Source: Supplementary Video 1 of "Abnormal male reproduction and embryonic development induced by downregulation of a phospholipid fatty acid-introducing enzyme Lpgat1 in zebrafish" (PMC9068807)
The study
The authors used CRISPR/Cas9 to make zebrafish with frameshift mutations in lpgat1, which encodes an enzyme that attaches fatty acids to lysophospholipids. They study reproduction, development and lipid composition in the mutants.

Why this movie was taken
It belongs to the time-lapse observation of eggs collected right after mating. The eggs most likely come from a heterozygous (lpgat1+/-) male crossed with a wild-type female, probably of the line called mutant 1; the caption does not state the cross, and it is unsure whether all panels share it. Eggs were embedded in 1% low-melting-point agarose in E2 medium and imaged in bright field (Zeiss Axio Observer Z1). There is no fluorescent marker. The layout is a 6 x 6 grid of 36 panels, one egg each, with thicker lines dividing it into four blocks of nine. The meaning of the small '1' boxes in some panels is not given. No clock or scale bar is visible in the supplied frames; the frame interval is not stated.

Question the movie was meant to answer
How does each egg from this cross change over the first hours after mating, and do the eggs differ from one another?

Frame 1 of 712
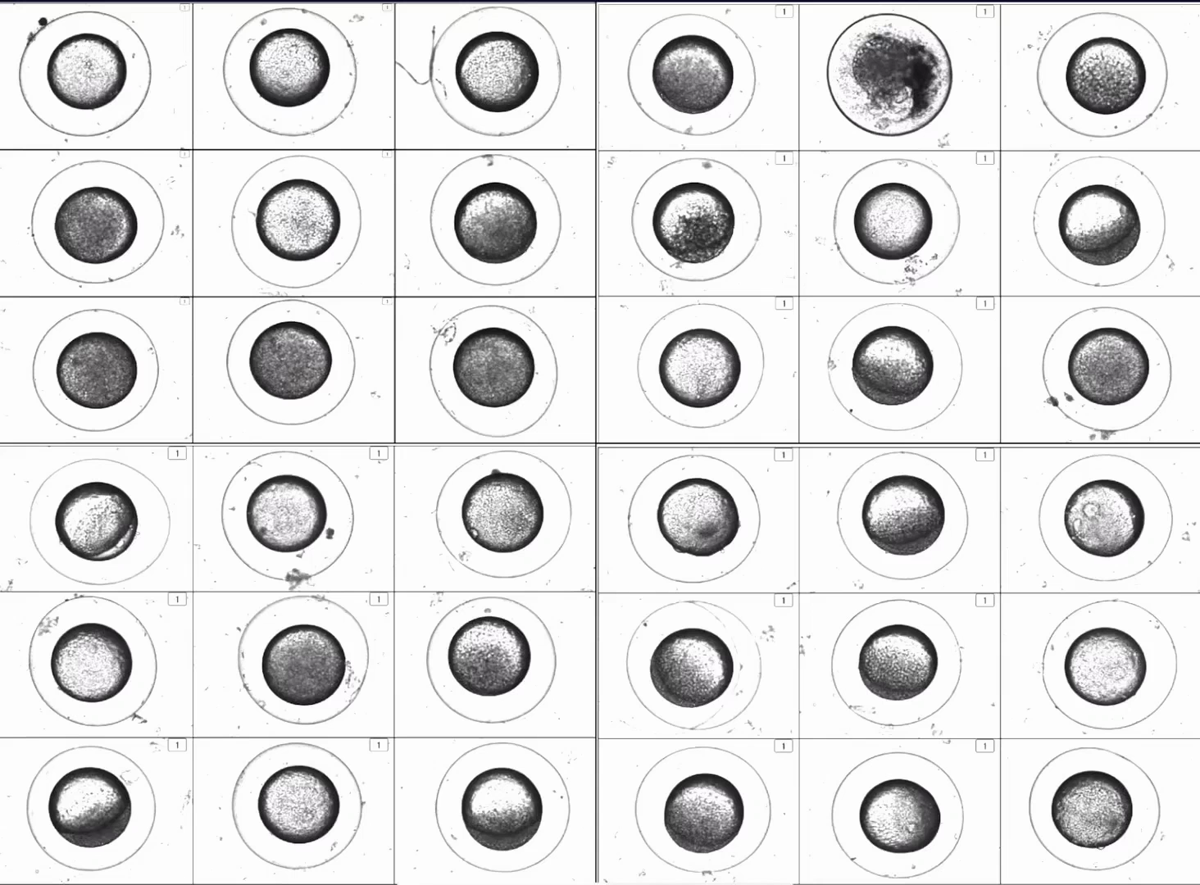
Each zebrafish egg begins as a single large cell, a yolk mass with a thin layer of cytoplasm, inside a chorion. Contact with water activates the egg even without sperm: cortical granules empty, the chorion lifts away, and cytoplasm streams to the animal pole to form the blastodisc. In fertilised eggs, division normally begins about 40 to 45 minutes later at 28.5 °C and repeats roughly every 15 minutes, run by maternal RNA and protein until the embryo's genome switches on at about 3 hours. In other work, fertilised eggs reach about 1000 cells by then, while unfertilised ones still look like one cell (PMC8762341).

If the cross is a heterozygous male with a wild-type female, the eggs carry normal maternal supplies, so failure to begin cleaving would point first to sperm or fertilisation, though poor egg quality could look the same.

Nearly all the eggs are already activated, with a wide perivitelline space around an intact, round cell. That does not show that sperm entered. Several eggs carry a grey, sharply bounded cap about a fifth of the egg's diameter thick, lying flush with the sphere. It could be the gathered cytoplasm of one cell or already a blastoderm of many small cells, which would not be resolved at this scale; I see no furrow. Evenly granular eggs may be viewed along the pole, and pale ones may be less advanced. One egg in the top row has already broken down, its dark, clumped contents filling the chorion.

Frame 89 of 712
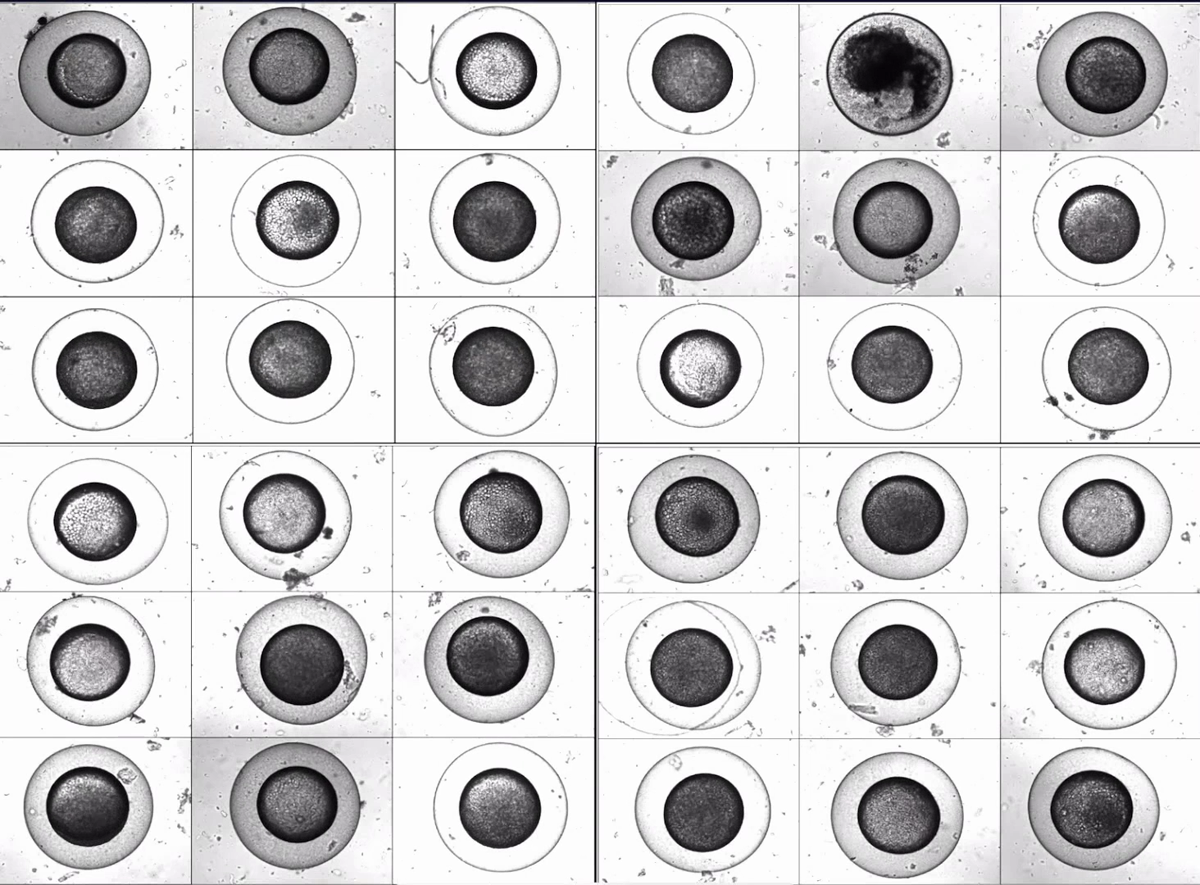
Many of the eggs are probably rolling inside their chorions rather than passing a developmental step. The shaded crescents spread gradually over the yolk, at different times in different eggs, until most have become evenly granular discs; one sixth-row crescent is still turning. One egg's dark spot likewise moves from near its rim to the centre. If the cap swings behind the yolk, we would be left looking through the yolk from the vegetal side. What turns the eggs is not shown; a difference in density between cytoplasm and yolk is a guess, and cytoplasm shifting within the egg could contribute. The panels hold their first image until about frames 33 to 47, so the early stillness is not a resting phase of the eggs.

The crescent-bearing eggs acquire the look of the granular ones, so that look need not mean a different stage. No furrow is visible, but this view could hide early ones. Chorion and cell diameters hold steady, so activation swelling is essentially over. The overall darkening in several panels includes the background, so it is not evidence of cell death.

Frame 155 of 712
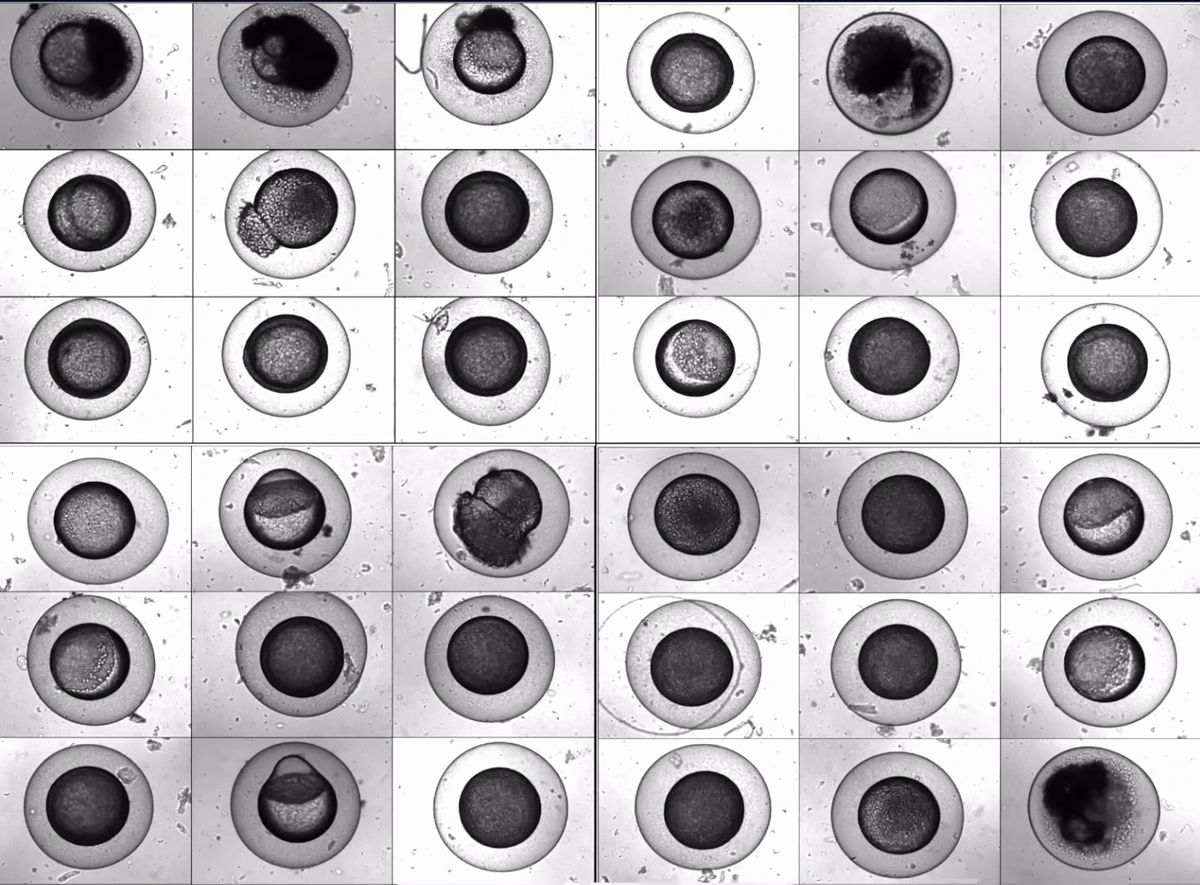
Some eggs now lose cell integrity. Six more have ruptured, three of them at the left of the top row. Two first push out a small bleb, and a dark mass then spills beside the remaining yolk. Another, in the second row, has just released coarse yolk globules through a local breach. Their chorions stay intact, so the failure is probably in the egg's membrane and cortex, and the escaping contents may darken as they coagulate.

Between about frames 93 and 131, eight pale eggs turn to show a grey or clear cap, a dark band and paler yolk; in several the cap is a smooth, clear dome. A crescent first swings in from the edge, and in the sixth-row egg a bright surface spot moves off centre just before the dome appears, so these eggs are rolling and the dome probably already lay on the far side. It is probably an undivided blastodisc, since no cell boundaries cross it. In some it then turns out of view again, leaving a crescent or granular disc, so it need not mean immediate rupture; one of the eight does burst.

In eight or nine other eggs, still round, the dark rim widens from about a fifth to a third of the egg's radius. This may be a spreading blastoderm, but thickening cortex is not excluded. No regular cleavage is resolved. Lysis fits unfertilised or poor-quality eggs, but failing embryos remain possible.

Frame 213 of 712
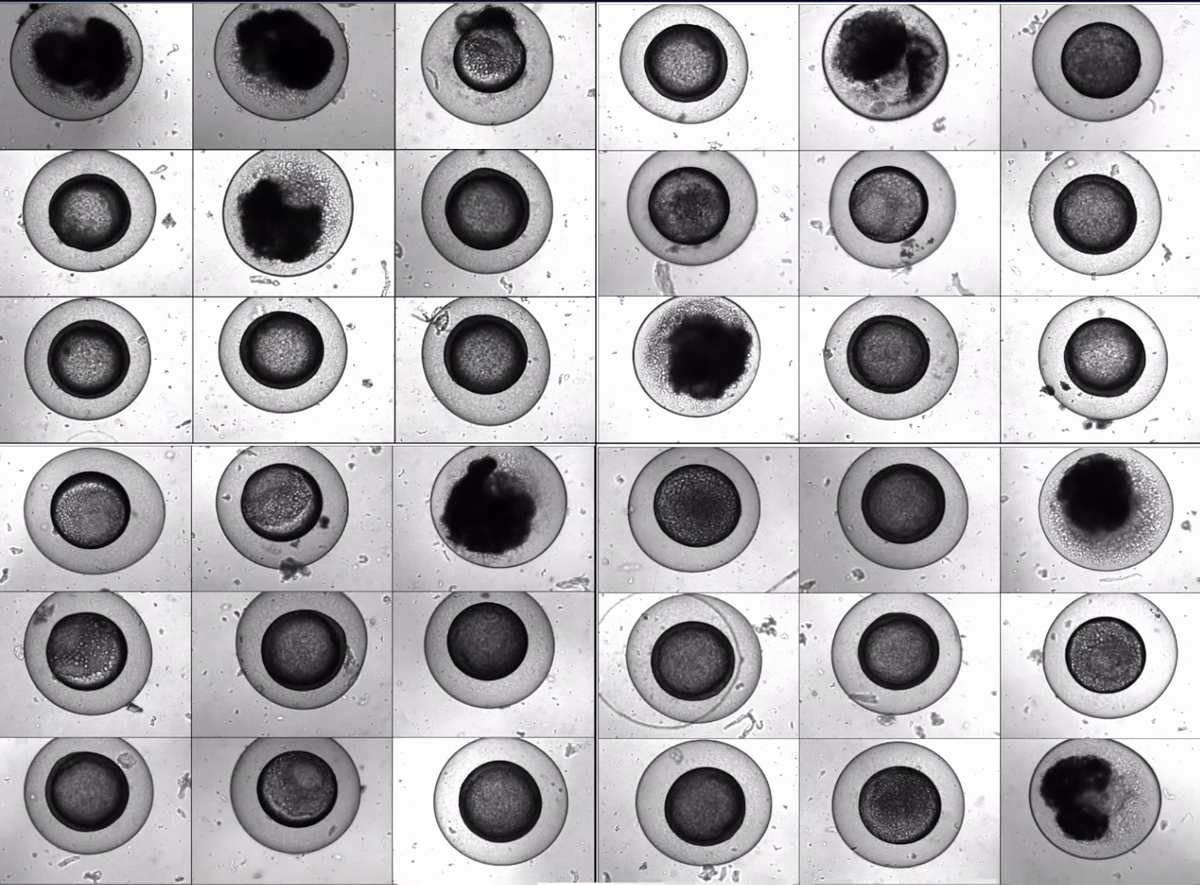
The eggs are now dividing into two groups. In 17, an even dark rim has gradually thickened around a paler granular yolk until it takes up about a third of the egg's radius, against about a fifth in the intact rimless eggs, while the cell's outline stays round. This is probably a blastoderm seen from the vegetal side. Its margin would stay hidden behind the yolk until it neared the equator, so the rim would mark roughly mid-epiboly rather than its onset. That would require fertilisation and earlier cleavages hidden on the far side or finished before the recording, but a uniform cortical thickening would look similar, and I still cannot resolve individual cells.

The other group loses order. Two more eggs have burst, making nine in all, and both go from intact to clotted within a short step, as expected when cortex and membrane fail and yolk spills into the perivitelline fluid. Two strongly capped eggs instead became round and coarsely granular without breaking, which favours rolling or subsidence of the cap over lysis. They and several rimless, coarse-grained eggs are probably unfertilised or arrested, with undivided cytoplasm. Sperm genotype cannot be read from this split.

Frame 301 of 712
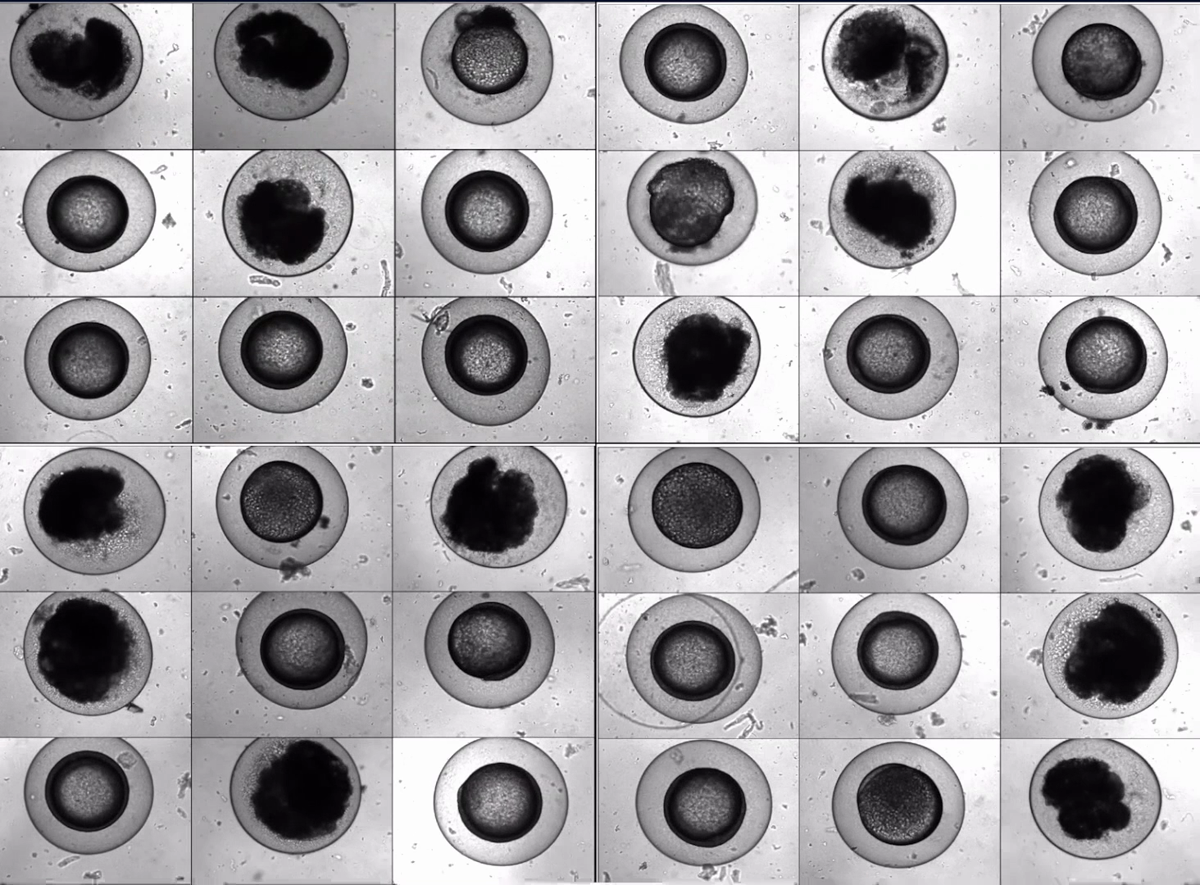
The loss of cell integrity is now wholly confined to eggs without the even dark rim. Five more have clotted and a sixth, in the second row, is bulging through a lumpy outline, while every clearly rimmed egg remains intact. This strengthens the two-group reading: a cellularised blastoderm probably stabilises the surface, whereas an undivided or arrested egg relies on its original membrane and cortex.

Failure follows a recognisable order. The egg usually keeps nearly its former diameter, then buckles and spreads abruptly to about 10 to 20% wider, and its contents then become opaque. So sudden a spread fits yolk spilling into the perivitelline space better than slow water uptake, although one intact fourth-row egg has gradually swollen by about a tenth. Yolk proteins probably precipitate as their salts are diluted. In one egg, a clear membrane-bound pocket briefly outlasts the clotting. At least four of the five had earlier shown caps that faded to crescents or granular discs, so fading does not protect against later lysis.

Among the rimmed eggs, a few rims are now thicker on one side, perhaps from tilt or uneven blastoderm. None shows clear yolk closure, so epiboly remains unproven.

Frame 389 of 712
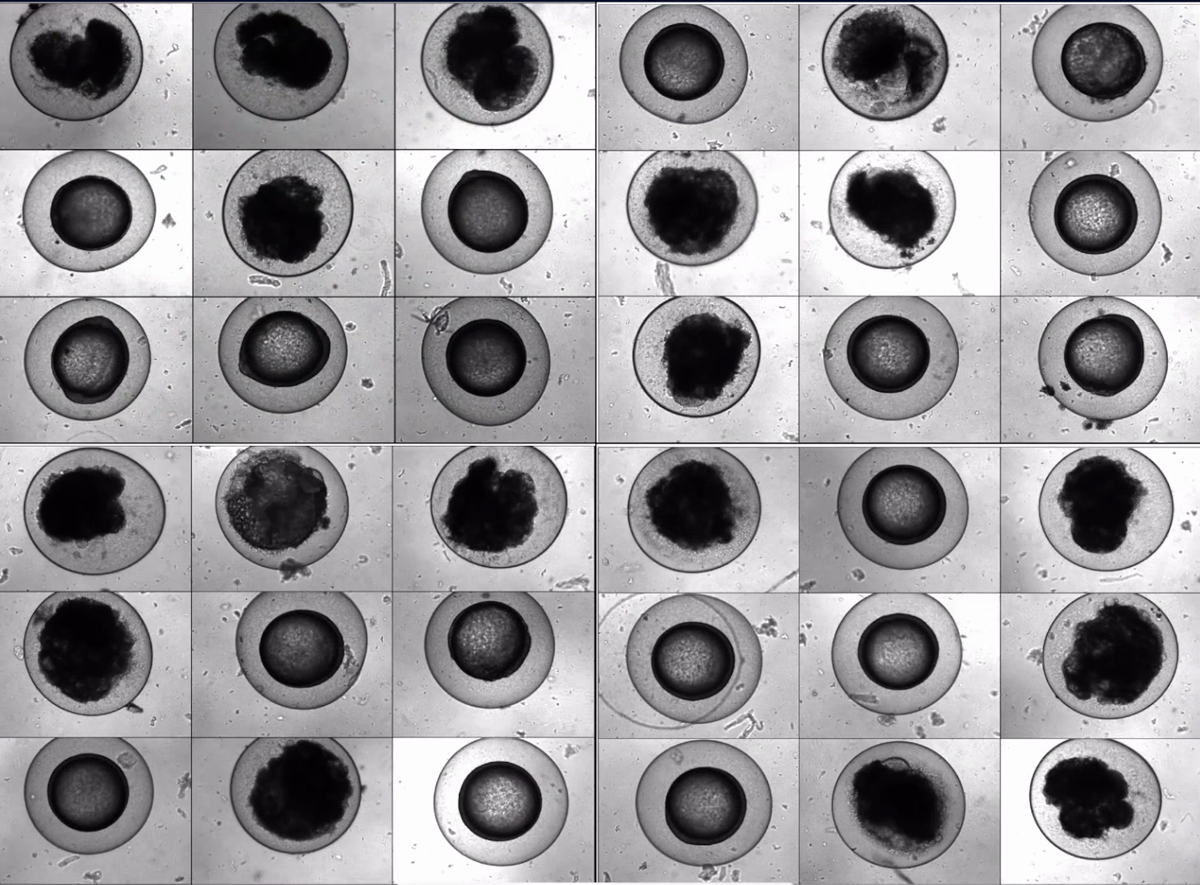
At least two of the rimmed eggs are now almost certainly embryos building a body axis. In the left pair of the third row, the granular yolk first hazes over, around frames 321 to 361; the round outline then gradually lengthens, with tissue thickening at roughly opposite ends as the yolk begins to clear. This fits the end of epiboly and the start of axis formation, when cells converging on the midline raise a head rudiment and a tail bud. A burst egg instead buckles, spreads and clots. In two second-row embryos the yolk has become hazy too, against a still-bright background, probably as blastoderm covers the vegetal pole, though focus could contribute. Epiboly is therefore no longer just one reading of the rim, although cell movement itself is unresolved.

Among the 19 rimless eggs, three more have clotted, and the yolk remnant of an earlier-burst top-row egg blebs into pockets and clots as well. One egg in the fourth row has swollen and is failing, and only the mottled top-row egg persists. All 17 rimmed eggs survive. Their differing shapes could reflect stage or viewing angle.

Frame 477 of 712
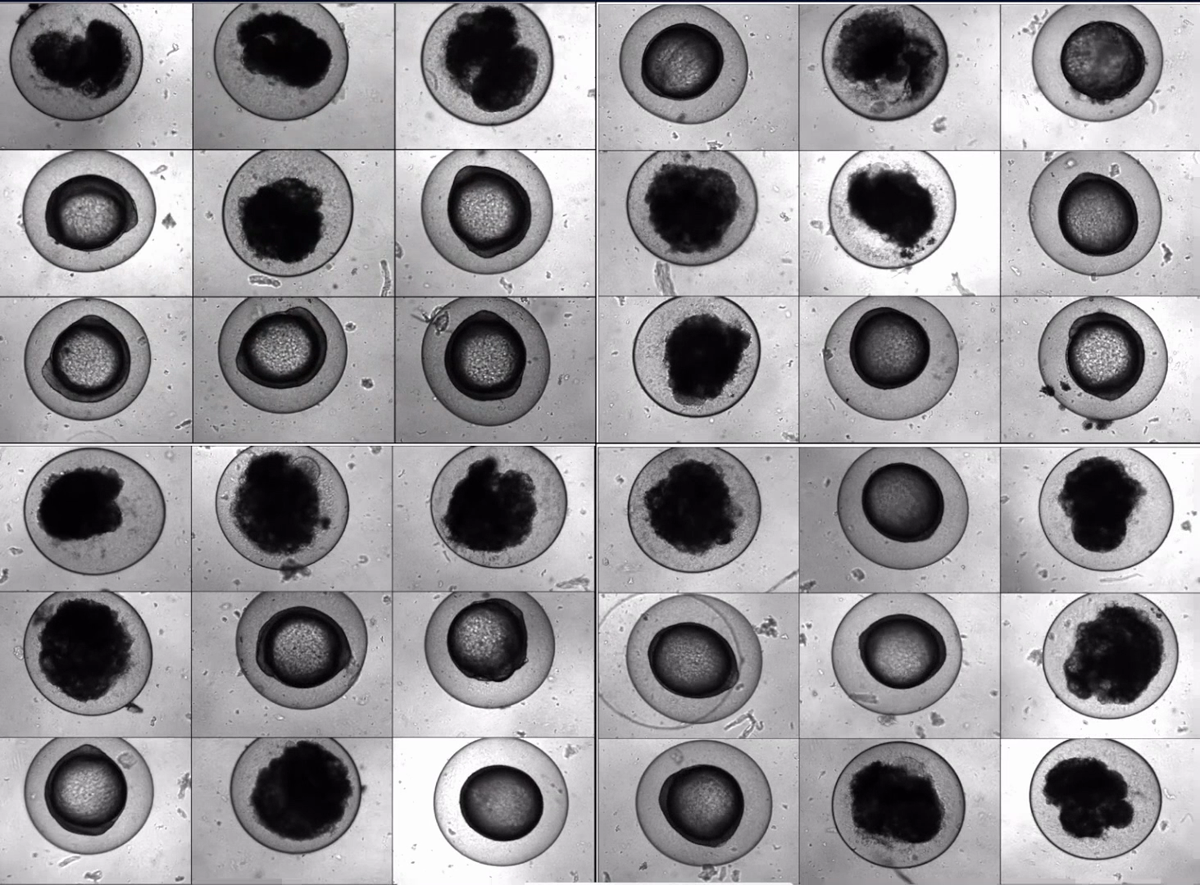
The surviving embryos are passing one after another from late epiboly into axis formation. Nearly all 17 now have an elongated or flattened outline, and many carry thickened tissue near opposite ends, probably the head rudiment and tail bud. Several take the same steps at different times: the granular yolk hazes over, the outline lengthens, then the yolk often clears. The left embryo of the second row and the third embryo of the third row complete this sequence, while the surviving fourth-row embryo has only recently hazed and lengthened. The repeated order strengthens the reading of the haze as blastoderm closing over the vegetal pole. Cells converging dorsally would raise the axis and thin the tissue elsewhere, clearing the yolk; a tilt onto the side could do the same.

The shape differences I left open are therefore partly due to stage. Somites are not resolved. The swollen fourth-row egg clotted early in the interval, leaving 18 of 19 rimless eggs collapsed; only the mottled top-row egg holds together.

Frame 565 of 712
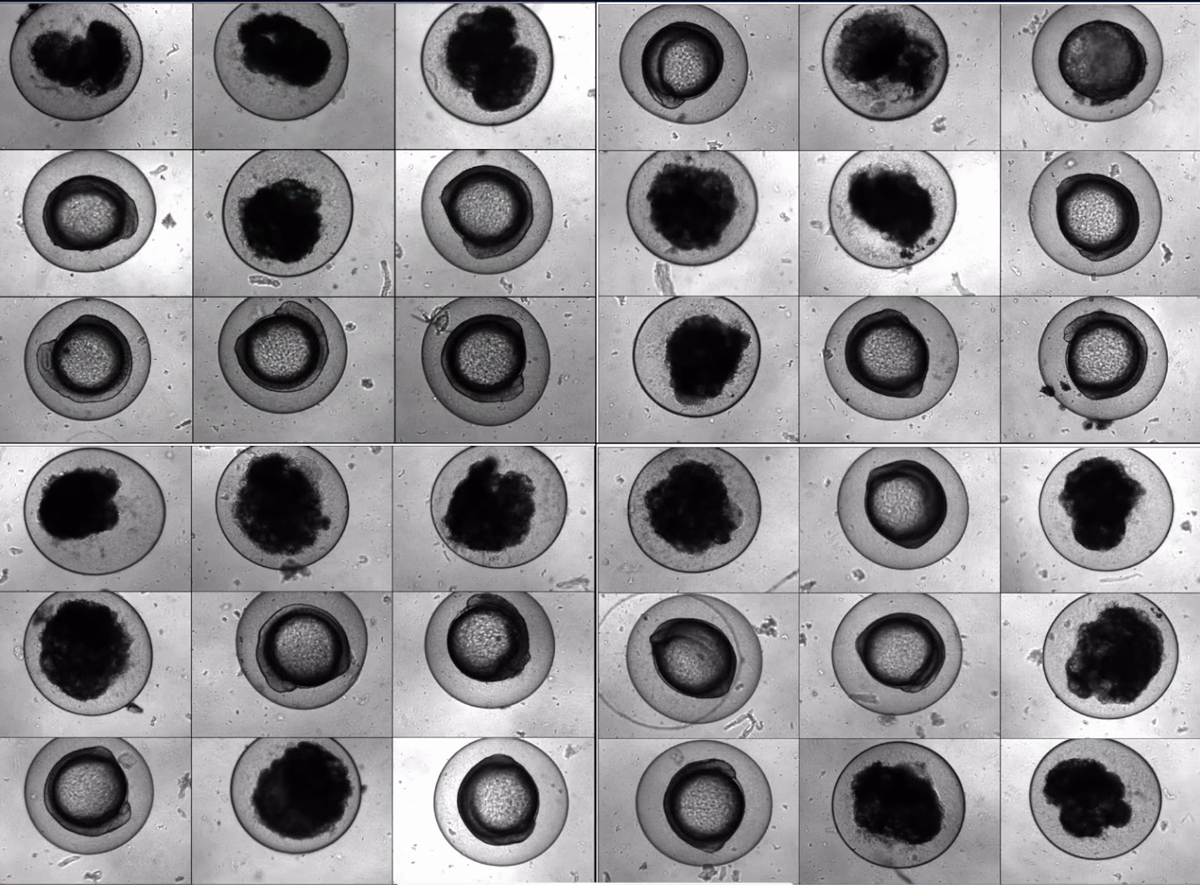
All 17 surviving embryos are strengthening the body axis and moving toward, or into, early segmentation. Convergence and extension are probably packing cells into the dorsal midline, so the head rudiment and tail bud now stand out as lobes near opposite ends of the yolk. The fifth embryo of the third row changes early: its yolk clears quickly, then its two ends slowly sharpen.

The fourth-row survivor, among the latest, lengthens and then shows an oblique band across its hazy yolk, probably the axis seen face-on. Late in the interval the band disappears from the yolk, which clears as tissue thickens at the edge. That favours a roll onto the side over local tissue thinning as the cause of clearing here. A similar band persists in the fourth embryo of the fifth row.

Somites remain unresolved. No further egg clots, and the mottled top-row egg persists without forming an axis, so the 17-to-19 split appears settled, though its genetic cause is not.

